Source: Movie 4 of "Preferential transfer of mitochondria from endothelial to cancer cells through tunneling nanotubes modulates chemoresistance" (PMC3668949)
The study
The authors culture human cancer cells with stromal cells (endothelial or mesenchymal stem cells) and study tunneling nanotubes, thin membrane bridges between cells that do not touch the substrate, and whether material passes between the cells.

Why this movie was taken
It is one of several live time-lapses of cell contacts. The caption gives a co-culture of MDA-MB231 breast cancer cells (no GFP) with E4ORF1+ endothelial cells expressing eGFP (green). Wheat germ agglutinin-Alexa Fluor 594 (red) labels cell membranes. Single confocal view, 16 frames; the printed clock runs from 00:00:00 to 00:39:27, probably h:min:s, so about 2.6 min per frame if evenly spaced. No scale bar is visible. Unsure: the caption says 1 hour, but the clock and the mostly green cells fit the next movie (Movie 5, eGFP endothelial cells alone, same red stain, 40 min) better, so the files may be swapped.

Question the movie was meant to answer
How do the membranes of neighbouring cells behave over time, and how, if at all, do thin connections between them arise?

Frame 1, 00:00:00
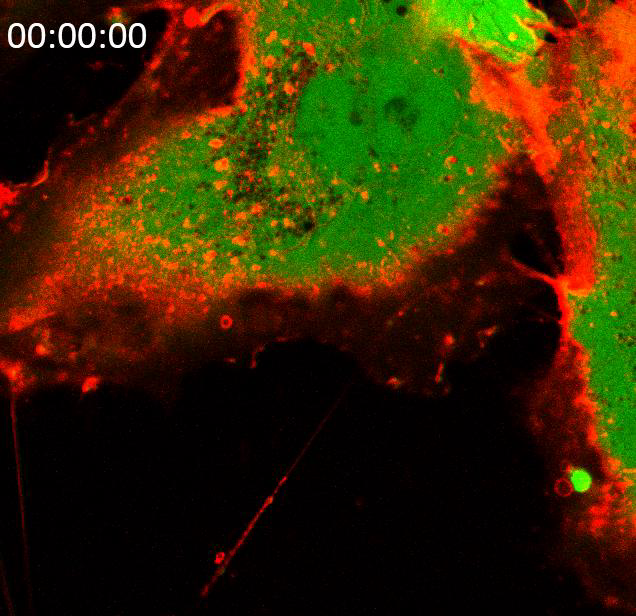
These cells are probably all endothelial: every cell body clearly in view contains eGFP, which fits the endothelial-only movie better than the captioned co-culture. eGFP fills the cytoplasm and diffuses into the nucleus, while nucleoli and perinuclear organelles exclude it. Wheat germ agglutinin binds sugars on surface glycoproteins, so it outlines the membranes. It also marks ring-like vesicles inside the large central cell, probably lectin-labelled membrane taken up by endocytosis.

Spread cells like these normally explore with thin, actin-driven lamellae and filopodia. Thin bridges can arise when a protrusion reaches a neighbour, or when touching cells separate and draw out a membrane tether. The time-lapse can help tell these routes apart.

At the start, the central cell is well spread, with a broad lamella so thin that it holds little eGFP. Its membrane already abuts or overlaps its neighbour's along a strongly stained border. Below that contact a cell-free gap opens, and a tapered, branching membrane process spans it from the neighbour's edge toward the lamella. Longer, straight strands, one beaded, cross the open space; they could be nanotubes or retraction fibres, and one optical plane cannot show whether they hang free of the substrate. An eGFP-filled sphere by the neighbour may be a bleb or cell fragment.

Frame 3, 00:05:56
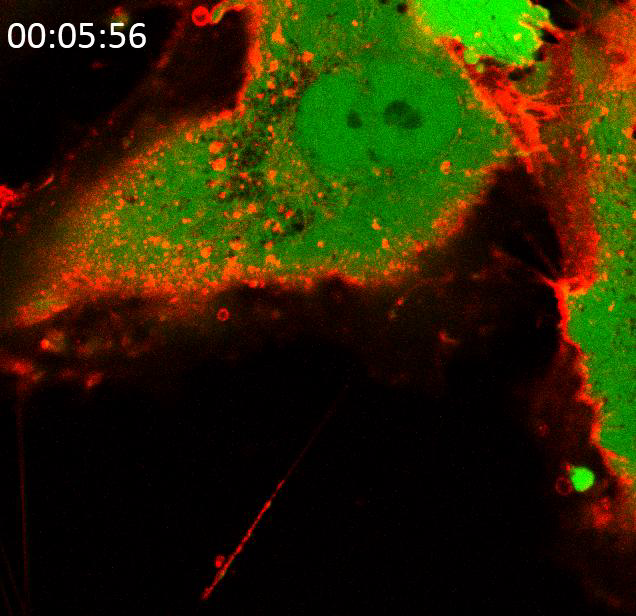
The contact between the central cell and its neighbour is being remodelled. The lectin-stained sheet along their border narrows, shows its first short fingers by 00:02:54, and by 00:05:56 ends in several of them lying over the neighbour. Actin probably drives this, either by pushing out filopodia or by pulling the margin back and leaving adherent strips behind; because the fingers appear as the sheet shrinks, I lean toward retraction. A clear separation of these two cells, with a tether drawn across it, is not seen.

The bright cell above starts to part from the same sheet, as small cell-free gaps open beneath its margin. That margin also gains small eGFP-filled bulges, probably blebs, where pressure pushes weakly anchored membrane outward.

The central cell's lamella and the branching process in the gap fade, but nucleoli sharpen at the same time, so a higher focal plane could explain this without real retraction. The beaded strand stays bright; its beads creep only slightly outward, away from the central cell.

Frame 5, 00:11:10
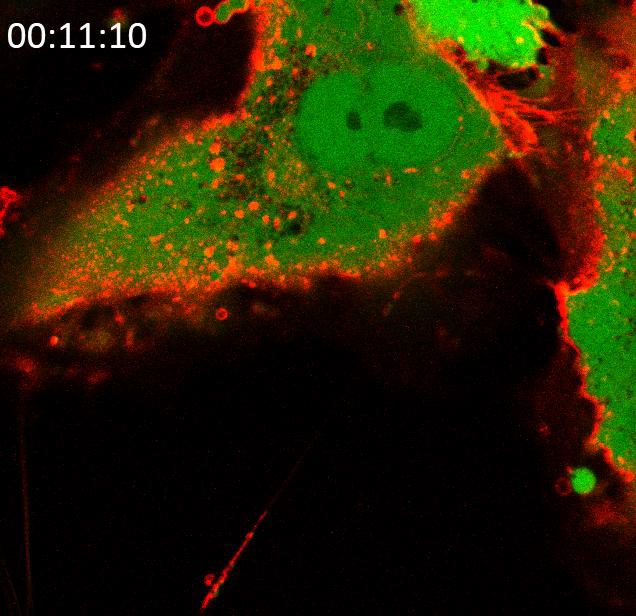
The membrane at the border between the central cell and its neighbour is resolving into long, nearly parallel strands. The short fingers become clearer by 00:08:35, and by 00:11:10 several reach further over the neighbour while their roots stay close to the central cell's edge. This weakens my preference for retraction, which would lengthen fibres mainly by pulling back their roots. Actin-driven filopodial growth now looks at least as likely, though one faint strand already reached far at 00:05:56, so a rising focal plane may be revealing some of the length. The central cell and its neighbour still overlap, and no bridge has clearly formed between them. The gap beneath the bright cell keeps widening, with thin membrane left at its margins.

The beaded strand moves its membrane lengthwise. The two beads nearest the central cell keep their spacing but travel away from it by roughly a fifth of its nucleus's length since 00:05:56, and a ring-like vesicle on the strand's side moves the same way about half as far. A change of focus alone would not carry evenly spaced marks along a strand, so the strand is probably sliding or its membrane is flowing outward. It also swings slightly sideways, which suggests it is partly off the substrate.

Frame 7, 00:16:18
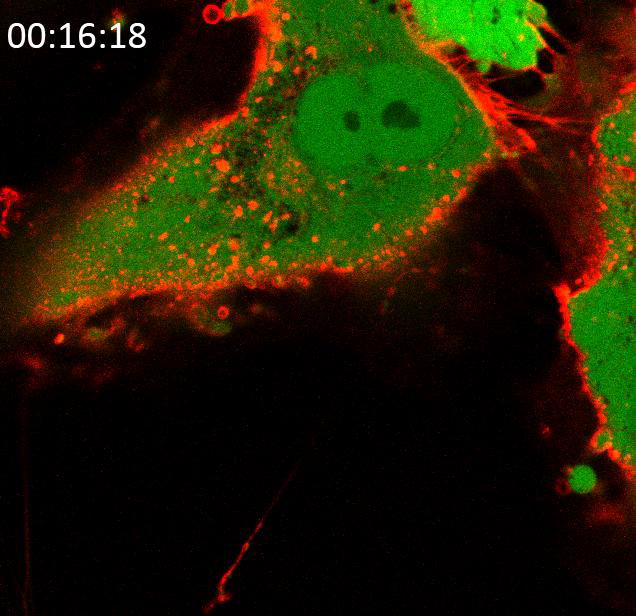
The strands from the central cell now converge into a few cables, and the longest meets the thick, eGFP-filled edge of the neighbour. Its far part is a faint thread at 00:13:44 and a continuous line by 00:16:18. This fits filopodia extending, then bundling or merging, but rising focus could also reveal a strand already there. The neighbour's stained lamella still lies beneath, so this may be a raised bridge starting over an existing contact. Any eGFP in the cable cannot be told from that lamella, and nothing shows the cytoplasms joined.

The cell-free gap beneath the bright cell triples in visible area, and fine threads stand out from that cell to the central cell and to nearby membrane, as expected if its margin pulls back between adhesions. A new eGFP-containing bulge, probably a bleb, appears below the central cell.

The beaded strand kinks where the vesicle now sits, while its beads keep creeping outward. Such flexing suggests that stretch is free of the substrate and slack, perhaps because membrane keeps arriving from the central cell's side.

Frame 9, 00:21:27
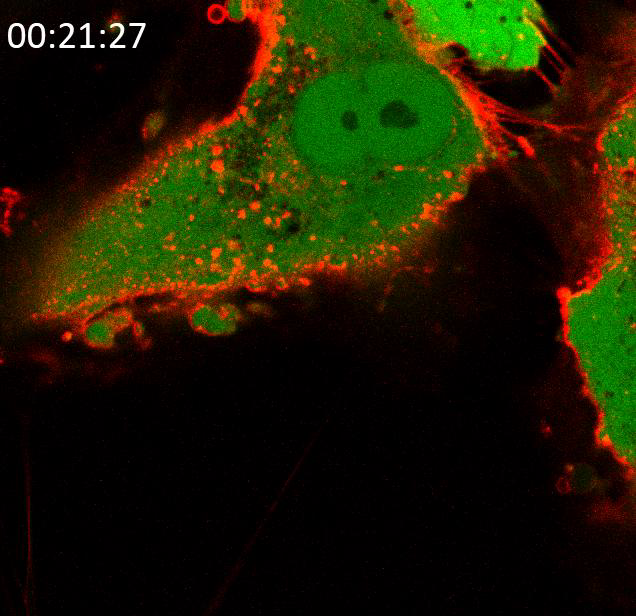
The stretched membranes now look more like the product of cells pulling apart. The bright cell above draws in and smooths its bulging margin as the gap beneath it doubles, leaving straight, nearly parallel threads to nearby membrane, as retraction fibres would. At the central cell's contact, the web between strands thins: a club-ended finger stands apart by 00:18:52 and is more sharply defined by 00:21:27, while the cell's edge draws back and the nucleus shifts slightly away. Because the nucleolar outlines keep their size, focus probably explains little of this step, and I now favour retraction there again. The longest cable persists to the neighbour's edge, but cytoplasmic continuity remains unproven.

The sphere beside the neighbour loses most of its eGFP by 00:18:52, yet its faint outline and attached lectin-stained ring remain. It probably ruptured, leaking soluble protein. Below the central cell, two eGFP-filled bulges enlarge or rise into focus, and another eGFP-containing body stands off its opposite free margin.

The beaded strand loses its kink by 00:18:52, then its remaining beads and vesicle by 00:21:27, leaving a faint straight line. Its far part dims abruptly while the part nearer the central cell hardly changes, so the far part may have been released, carried on, or moved out of the plane.

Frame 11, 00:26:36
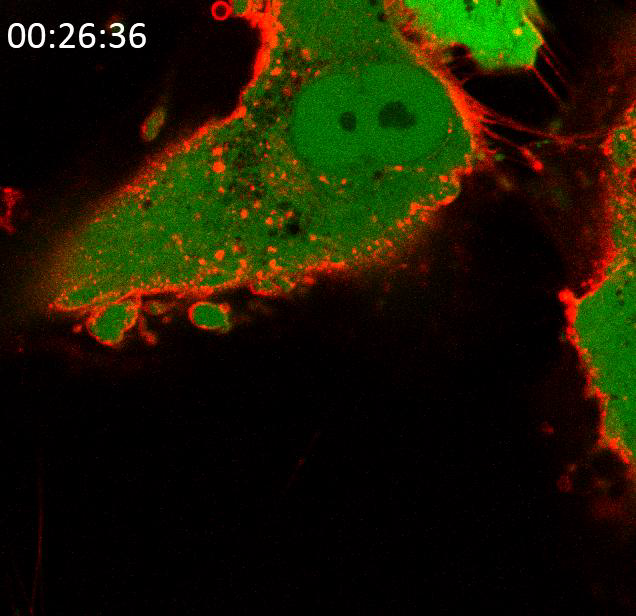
The central cell and its neighbour now have more space between their in-focus edges, and the longest cable still spans it. Both edges draw back while the web between strands thins, as expected if separating cells draw shared membrane into tethers. Rising focus through dome-shaped cells would also shrink both outlines, but the nucleoli keep their size and the nucleus itself has shifted slightly away from the neighbour, so separation is likely. The club-ended finger complicates simple retraction: its root recedes, but its tip also moves toward the neighbour, so it may be extending, swinging freely, or attached to the neighbour's thin margin.

The cable bends at a node before reaching the neighbour, so it is not uniformly taut. Small eGFP-containing specks appear beside it, perhaps blebs or fragments, but no continuous eGFP runs inside it, so an open channel remains unproven.

Below the central cell, the two bulges become rounder with clearer lectin-stained rims, supporting membrane-bound blebs.

The formerly beaded strand is reduced to a short, faint segment midway along its path; loss of focus or release of its far end could both explain this. Another long strand, which runs from the central cell's far tip, bows and shifts sideways as that tip draws in, suggesting it is partly unattached to the substrate.

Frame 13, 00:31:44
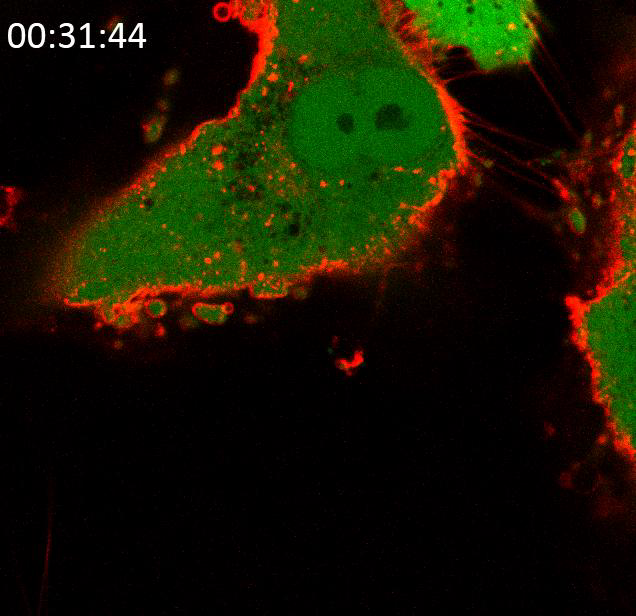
The central cell and its neighbour keep drawing apart, and the membrane between them is sorting into separate, straight strands. Both in-focus edges recede while the web at the strands' roots shrinks, supporting tether drawing; the nucleoli still change little, so a rise in focus adds only part of it. The club-ended finger is longer, with its tip moved much further toward the neighbour, so pulling back at the root is not the whole story; its tip may be carried by the neighbour's thin margin. The threads linking the central cell to the bright cell lengthen across their widening gap.

The longest cable straightens, but by 00:31:44 its last stretch blurs into a patch of vesicles and membrane before the neighbour. Attachment there is now uncertain, and the strands still show no continuous eGFP. A lectin-rimmed, eGFP-filled body sharpens beside the club, probably a bleb or fragment.

Below the central cell, the larger bleb loses volume and crumples by 00:29:10, as expected if actin rebuilds its cortex, though focus could contribute.

The formerly beaded strand disappears, and a lectin-rich membrane clump with eGFP specks appears at the end of its path nearest the central cell: perhaps a snapped, recoiled strand, or drifting debris.

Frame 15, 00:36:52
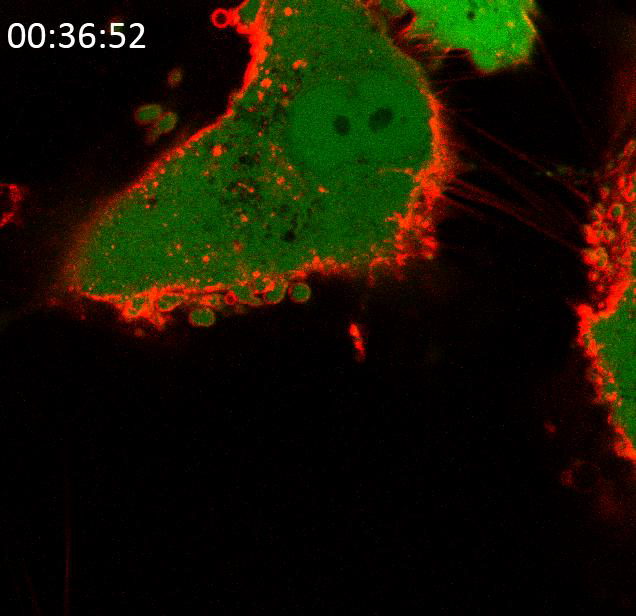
The central cell and its neighbour are now linked by several long, mostly straight membrane strands, the clearest sign so far of tethers drawn out as touching cells separate. The neighbour's thin sheet collapses by 00:34:18 into a margin crowded with vesicles or blebs. The club at the finger's tip and the lectin-rimmed, eGFP-filled body move inward with it and join that margin by 00:36:52. So the tip was probably attached to the neighbour's retracting sheet and carried with it while the root receded.

Both margins look crumpled, as expected if retracting cells fold surplus membrane. The larger nucleolus shrinks while the smaller one does not, so a shift in focus or a tilting nucleus may affect the outlines here. The eGFP specks lie in a loose row across the gap but fill no tether continuously, so open channels remain unproven.

Below the central cell, several rounded, eGFP-filled blebs stand out, so blebbing continues there.

The isolated clump straightens by 00:34:18 into a short rod with an eGFP speck at its end, then moves toward the central cell, whose margin sends a faint process in its direction. It keeps its lectin signal, so it is probably one membrane fragment being drawn back, which favours a recoiled strand over drifting debris.

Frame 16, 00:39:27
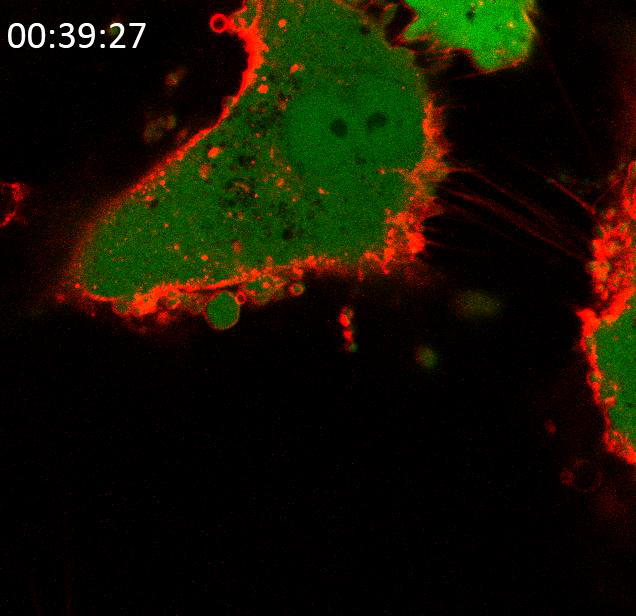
The central cell keeps pulling away from its neighbour, leaving membrane tethers across the widening gap. Its contact-side edge recedes into concave arcs between tapered strand roots, as expected where anchored strands resist retraction. This edge moves several times further than the nucleus or the opposite end, so uniform drift does not explain the step; the larger nucleolus shrinks again, so focus may contribute. The bright cell hardly moves.

Several tethers still nearly reach the neighbour, but some look curved or kinked, so they are not uniformly taut. One that spanned most of the gap now shows only its far part, and others show only as stubs, broken or out of plane. Without continuous eGFP inside them, I still cannot call them open nanotubes.

Below the central cell, one large eGFP-filled bleb now stands out while a neighbouring bleb is smaller, probably cytoplasm pushing out where the cortex is weak. Blurred eGFP-containing bodies in the gap may be detached blebs.

The isolated rod moves still closer to the central cell and becomes beaded, keeping its lectin signal and an eGFP speck at its end. A membrane fragment that is being drawn in and may be vesiculating fits this best. Overall, the movie favours tethers formed by separation, with some protrusion not excluded.

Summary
Neighbouring cells, probably all endothelial, overlap through thin lamellae, and as their bodies draw in, the shared membrane sorts into strands. At 00:00:00 a broad lectin-stained border joins the central cell to its neighbour. By 00:11:10 that border has resolved into near-parallel fingers, and by 00:21:27 the web between them thins. From 00:26:36 the gap widens, and by 00:31:44 separate strands cross it. By 00:34:18 the neighbour's thin sheet collapses into a vesicle-crowded margin, carrying the club-ended strand's tip with it. At 00:39:27 the central cell's contact side is scalloped between tapered roots, with several tethers nearly reaching the neighbour. The bright cell parts from the same border from about 00:05:56, leaving similar threads.

Cortical actin and myosin probably pull the cell bodies in while adhesions hold the strand ends, but neither was labelled. Blebs swell and shrink below the central cell from about 00:16:18. Rising focus probably exaggerates the early retraction, when nucleoli come into view, and perhaps the last 8 minutes, when the larger nucleolus shrinks. Between 00:11:10 and 00:31:44 the nucleoli change little while the gap between the cell bodies grows by over half, so much of the separation is real.

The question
Partly answered. The movie favours bridges forming when touching cells separate: membrane that was a continuous contact at 00:00:00 becomes a thinning web at 00:21:27, separate strands at 00:31:44, and long tethers at 00:36:52–00:39:27. This is one of two recognised routes to nanotubes, the other being filopodia-like extension [PMC13237313]. A border turns into parallel strands in the same way in the study's movie of cells without eGFP, probably the ovarian cancer cells. Filopodial extension is not excluded, because several fingers lengthened between 00:05:56 and 00:11:10 while their roots hardly moved, and focus was changing. The origin of the long strands in the open space is unseen, since they were present at the start. Single-plane images cannot prove that the tethers hang free of the substrate. No continuous eGFP appears inside them, but eGFP dims by about 40% in the central nucleus during the movie, so weak filling late on could be missed, and transfer between eGFP cells would be hidden anyway.

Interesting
1. Beads on one long strand travel away from the central cell at constant spacing, about a third of the nucleus's length by 00:18:52, while the strand kinks. Its far part then fades abruptly, and a lectin-rich clump appears at the central cell's end of its path at 00:31:44, then moves toward the cell. Sliding membrane followed by a snap and recoil fits, with moderate to low confidence because the break is unseen. Test with z-stacks, faster imaging and an actin label.

2. A lectin-rimmed, eGFP-filled body sits beside the club-ended finger at 00:31:44, and vesicles crowd the neighbour's margin by 00:36:52. These could be migrasome-like; migrasomes form by local swelling of retraction fibres, stabilised by tetraspanin-4 [PMC9950420], and would be another possible route for material to pass between cells. Confidence is low, as they could be blebs. Test with tetraspanin-4 labelling, z-stacks, and donor and recipient cells in different labels.

3. The sphere beside the neighbour loses about three-quarters of its remaining eGFP between 00:16:18 and 00:18:52, yet its outline remains. Rupture with leakage of soluble protein is likely; focus loss or bleaching alone fits poorly because the attached ring stays visible and the central nucleus dims only slightly in that step. Test with a membrane-impermeant dye and faster imaging.

4. Several margins draw in while blebs appear, and cells also retract in other movies of this study. This could be a shared stress response to light, since blue light alters cell motility at high intensity [PMC8718804], or to lectin, which can crosslink glycoproteins. Confidence is low to moderate. Test with lower light, a different membrane label, unlabelled controls, and myosin II inhibition, which should reduce retraction and tether formation if contractility drives them.

